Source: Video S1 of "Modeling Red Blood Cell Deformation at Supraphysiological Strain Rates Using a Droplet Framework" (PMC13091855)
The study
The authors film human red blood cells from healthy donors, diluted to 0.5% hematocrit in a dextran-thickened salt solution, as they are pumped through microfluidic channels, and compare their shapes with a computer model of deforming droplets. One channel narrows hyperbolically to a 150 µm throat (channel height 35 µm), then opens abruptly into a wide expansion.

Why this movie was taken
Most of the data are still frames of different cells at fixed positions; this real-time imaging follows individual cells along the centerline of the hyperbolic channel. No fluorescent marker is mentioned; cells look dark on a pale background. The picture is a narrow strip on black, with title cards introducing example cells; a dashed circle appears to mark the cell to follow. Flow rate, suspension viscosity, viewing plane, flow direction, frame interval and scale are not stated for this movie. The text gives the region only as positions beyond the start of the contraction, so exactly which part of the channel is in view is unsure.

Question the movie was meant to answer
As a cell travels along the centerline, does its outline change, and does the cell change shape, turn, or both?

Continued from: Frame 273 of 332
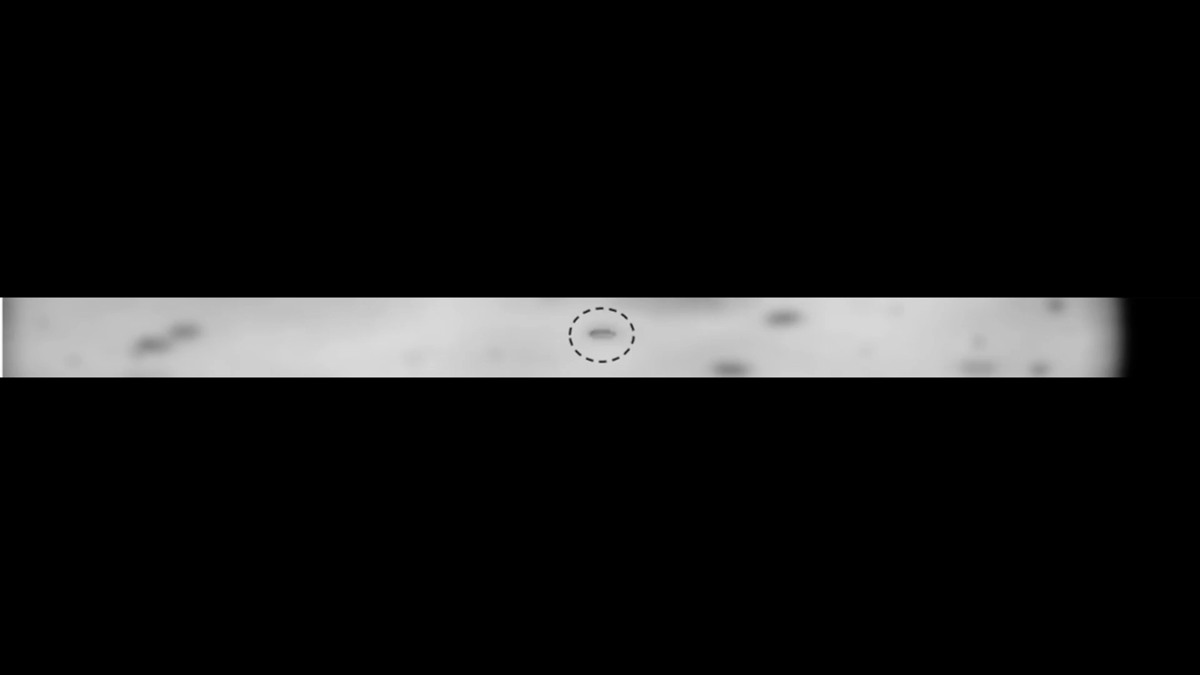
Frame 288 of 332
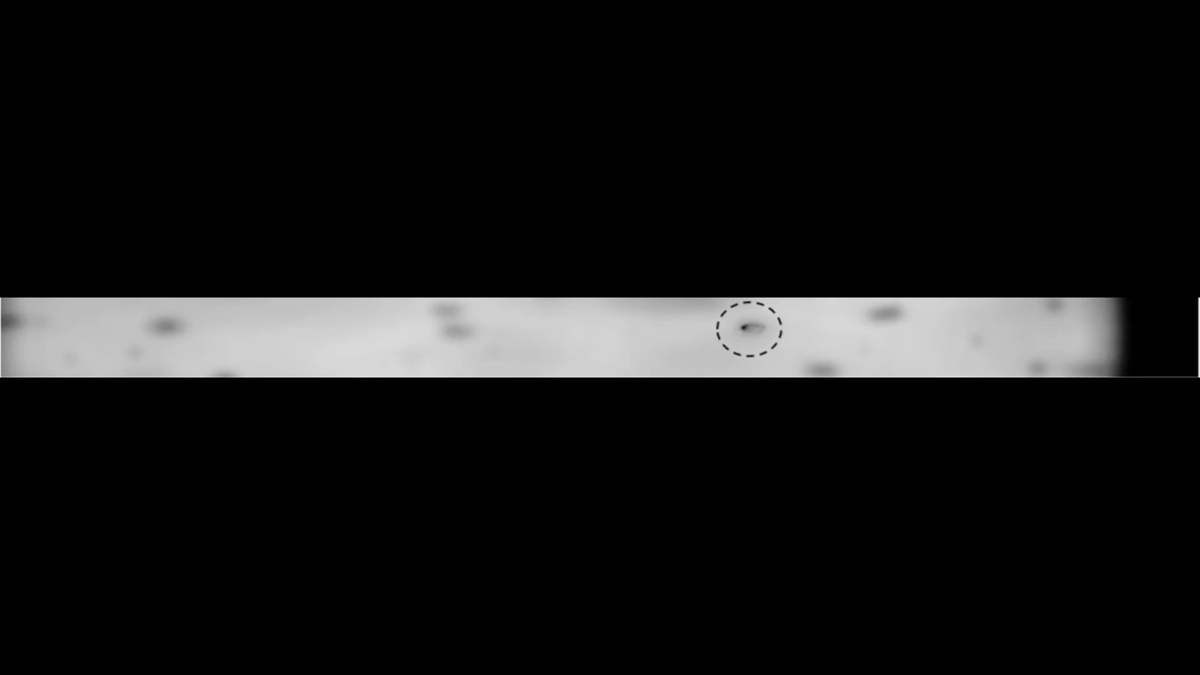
The second red cell is now rearranging unevenly along its length: its upstream end has become small and very dark, while its downstream part is paler, broader and edged by a thin dark line. It is hardly shorter than before, so the "compression" named on the card is not yet clear in this cell. A tilting disc, with its rim tipping toward the viewer, or a membrane folding at one end would each put more haemoglobin in the light path there, though focus also affects darkness. The first cell also had a dark upstream end when it appeared, and later a dark downstream half, so a dark end seems to be a passing orientation or fold state rather than a fixed feature of either cell.

The load is better supported. The marked cell advances about one and a half times as far as its downstream neighbours, and the upstream pair, one of which is the first example cell, travels nearly twice as far as it does. The first cell has overtaken its partner while the two separate sideways: the spreading stream carries them apart, and the partner, farther from the axis of spreading, rides in slower fluid.

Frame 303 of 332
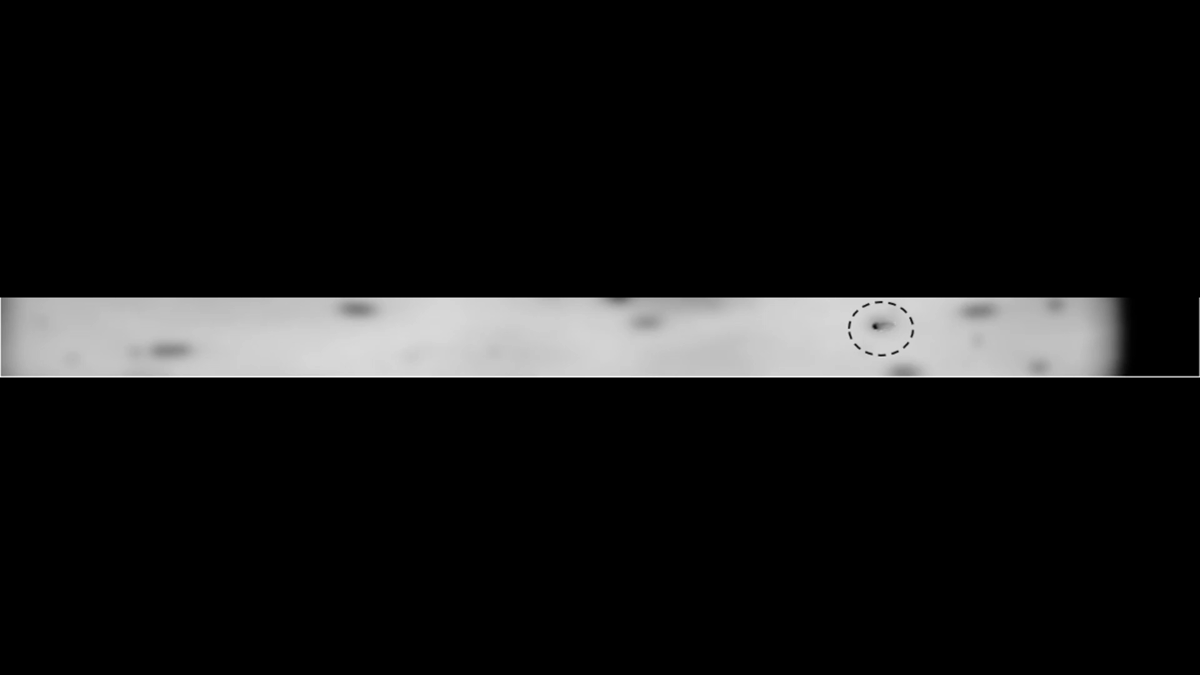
The second red cell keeps its lopsided form and shortens by only about a tenth, so it shows at most a gradual compression. Its upstream end is still small and very dark, now slightly rounder, while the paler downstream part has drawn in without the cell widening. Because the dark end has persisted as the cell travelled, a tilt or fold that stacks haemoglobin in the light path is more likely than brief flicker. The visible area falls slightly over this step, which hints that material is moving into the viewing depth; spectrin recoil may accompany this, but turning is not excluded.

The marked cell again travels about one and a half times as far as its downstream neighbours, consistent with slowing flow. The first example cell, upstream at this same moment, pulls farther ahead of its partner, which has drifted to the edge of the view. Cells in neighbouring layers thus move at different speeds, and such shear could itself turn a cell.

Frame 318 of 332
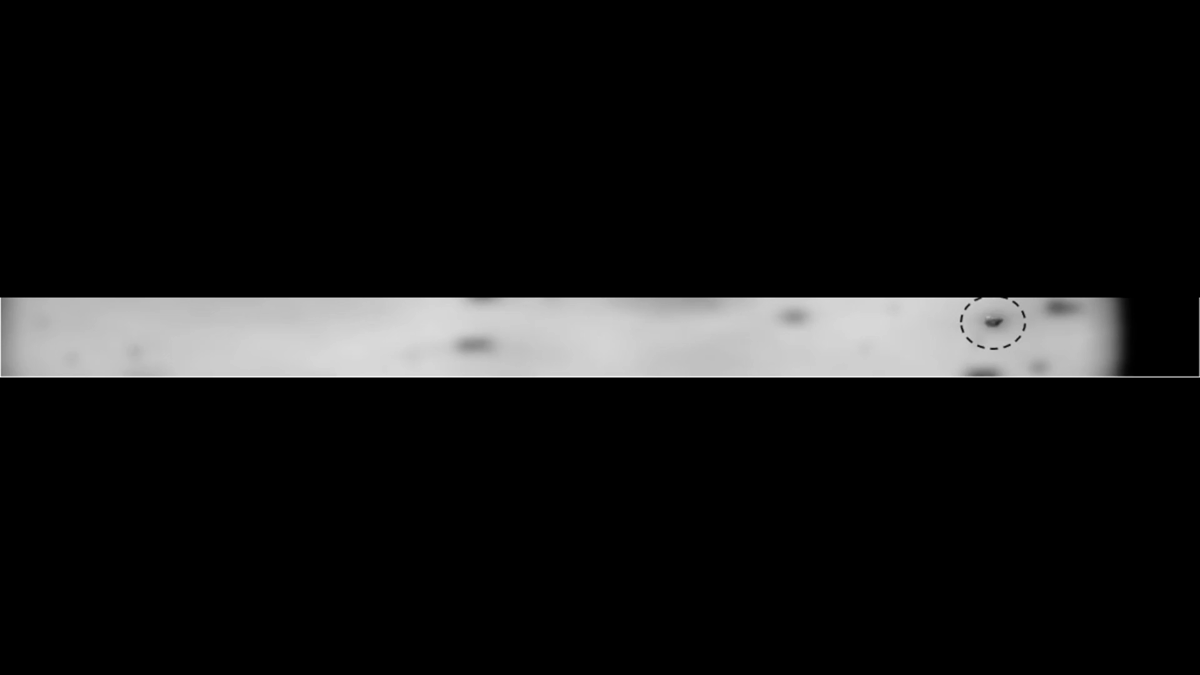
The second red cell now becomes compact, the clearest shortening it has shown. Its length falls by roughly a fifth to a quarter, to about twice its width, and its pale downstream part is replaced by a denser body. The dark upstream end has gone: darkness now gathers along the middle and one long side, with a small pale notch opposite. The tilt or fold at that end has therefore moved or opened. A cup or fold closing under axial compression, with spectrin recoil, could produce this profile, but so could a cupped or biconcave cell rotating.

The marked cell still travels about a third farther than its downstream neighbours, and those on opposite sides drift apart, consistent with slowing, spreading flow. It widens little in this step, but compared with its first thin profile it is about a third shorter and nearly twice as wide. That overall exchange of length for breadth is what in-plane compression would give, although most of the widening came early, as rolling would also allow.

The first cell, upstream at this same moment, is still a longer spindle, so in one stream the cell farther along is the more compact. That fits a change set by position, with each cell following its own intermediate shapes and probably combining deformation and turning.

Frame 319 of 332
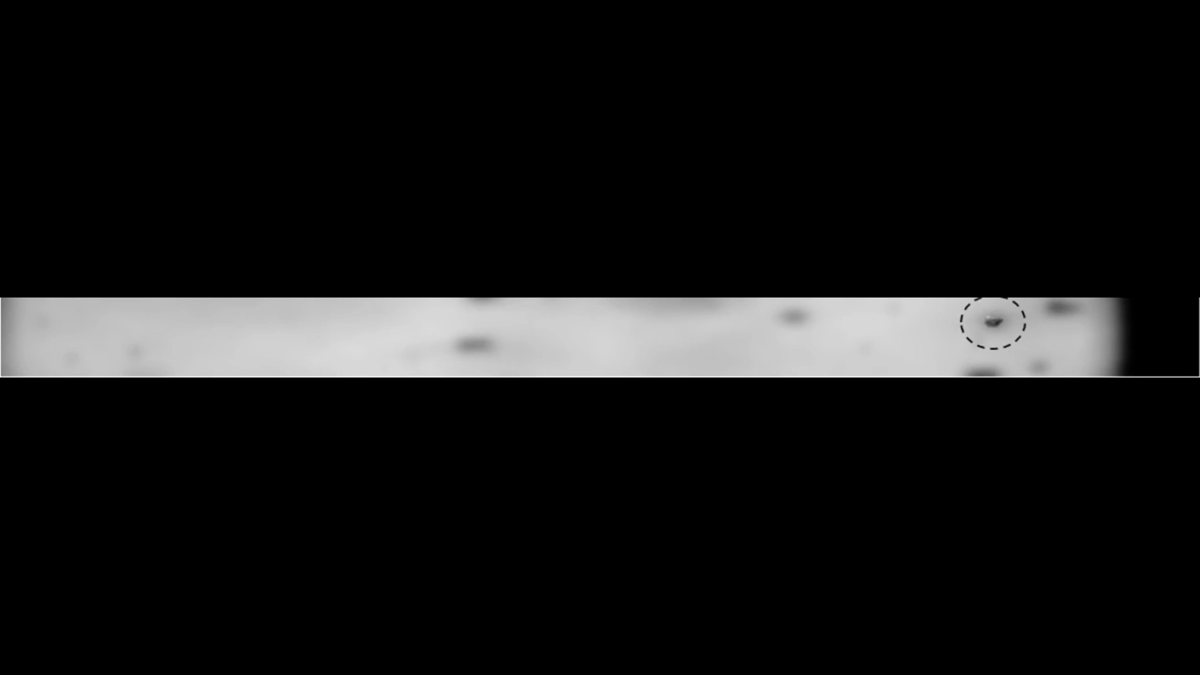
The second red cell shows no further response: it keeps the same compact body, dark long side and small notch, and every neighbour stays in place. As with the first cell, this is almost certainly one recorded moment held on screen, because cells moving at different speeds would not all stop together in a driven stream. It therefore does not show that the spectrin network has finished recoiling or that the membrane has settled into a stable cup or fold.

The compact form is only the latest shape shown. The second cell is still about twice as long as wide, so it may have been recorded partway through its shortening or rotation. A later view would be needed to see whether it rounds further, spreads across the flow or lengthens again.

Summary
A red cell is a haemoglobin-filled bag whose bilayer resists area change while its spectrin network shears and recoils, so viscous flow can reshape it without wall contact. Both marked cells entered slender and aligned with the stream (frames 92 and 258), as upstream stretching could leave them, although edge-on discs would look similar. The two clips overlap in the same recorded events: frames 92, 107, 122 and 137 match 273, 288, 303 and 318, with a different cell kept sharp. The second cell travels ahead of the first, so there are only six recorded moments.

Assuming even intervals, both cells trace one slowing curve along the channel; the first cell's advance falls to about 40% of its initial value. Streamlines fan apart in view at about the same rate, so the slowing fluid, probably in the expansion, spreads mainly in the viewed plane.

The first cell's profile became wavy (107), straightened (122), broadened slightly (137), then its dark body was less than half as long (152), with a faint shadow to one side. The second nearly doubled in width (273), became dark at its upstream end (288–303), then compact, about twice as long as wide (318). Held images (153, 319) hide any later recovery, and the true interval is unknown, so no rates follow.

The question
The outline clearly changes. Both examples shorten along the flow: the first's dark body strongly between frames 137 and 152, the second by about a third from 258 to 318. Whether the cells deform, turn or both is only partly answered. In-plane spreading should shorten and widen a passive cell. The second does both overall, but widens before it shortens, as a rolling disc might. The first held its length while the fluid slowed by half, then compacted with little widening, which suggests turning or folding into depth, unless its faint shadow is part of the cell. In a similar channel, cells became nearly circular beyond the contraction, and tumbling and rolling appeared only there (PMC6843121). I favour combined deformation and turning, but one projection of two cells cannot prove it.

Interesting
First, the cells trade length for breadth differently: the second widens as it shortens overall, whereas the first's dark body loses more than half its area. I am fairly confident of the difference in the dark bodies, much less of its cause. Simultaneous views from two directions, or holographic thickness maps, would test it.

Second, a dark end is temporary. The first cell is dark upstream (92), then downstream (137); the second is dark upstream (288–303), then along one side (318). Rotation or a travelling fold could do this; focus could too. Confidence is low with two cells. Tracking many cells, including glutaraldehyde-stiffened ones, would help: rigid cells that still shorten in outline must be turning.

Third, several unmarked neighbours keep nearly constant softened lengths while slowing (for example, the off-axis cell ahead in frames 92–122), though the second cell shortens even when softened (92–122). Compaction may therefore vary with layer or starting orientation. Confidence is moderate at this coarse resolution; unblurred images of every cell, sorted by distance from the axis, would test it.

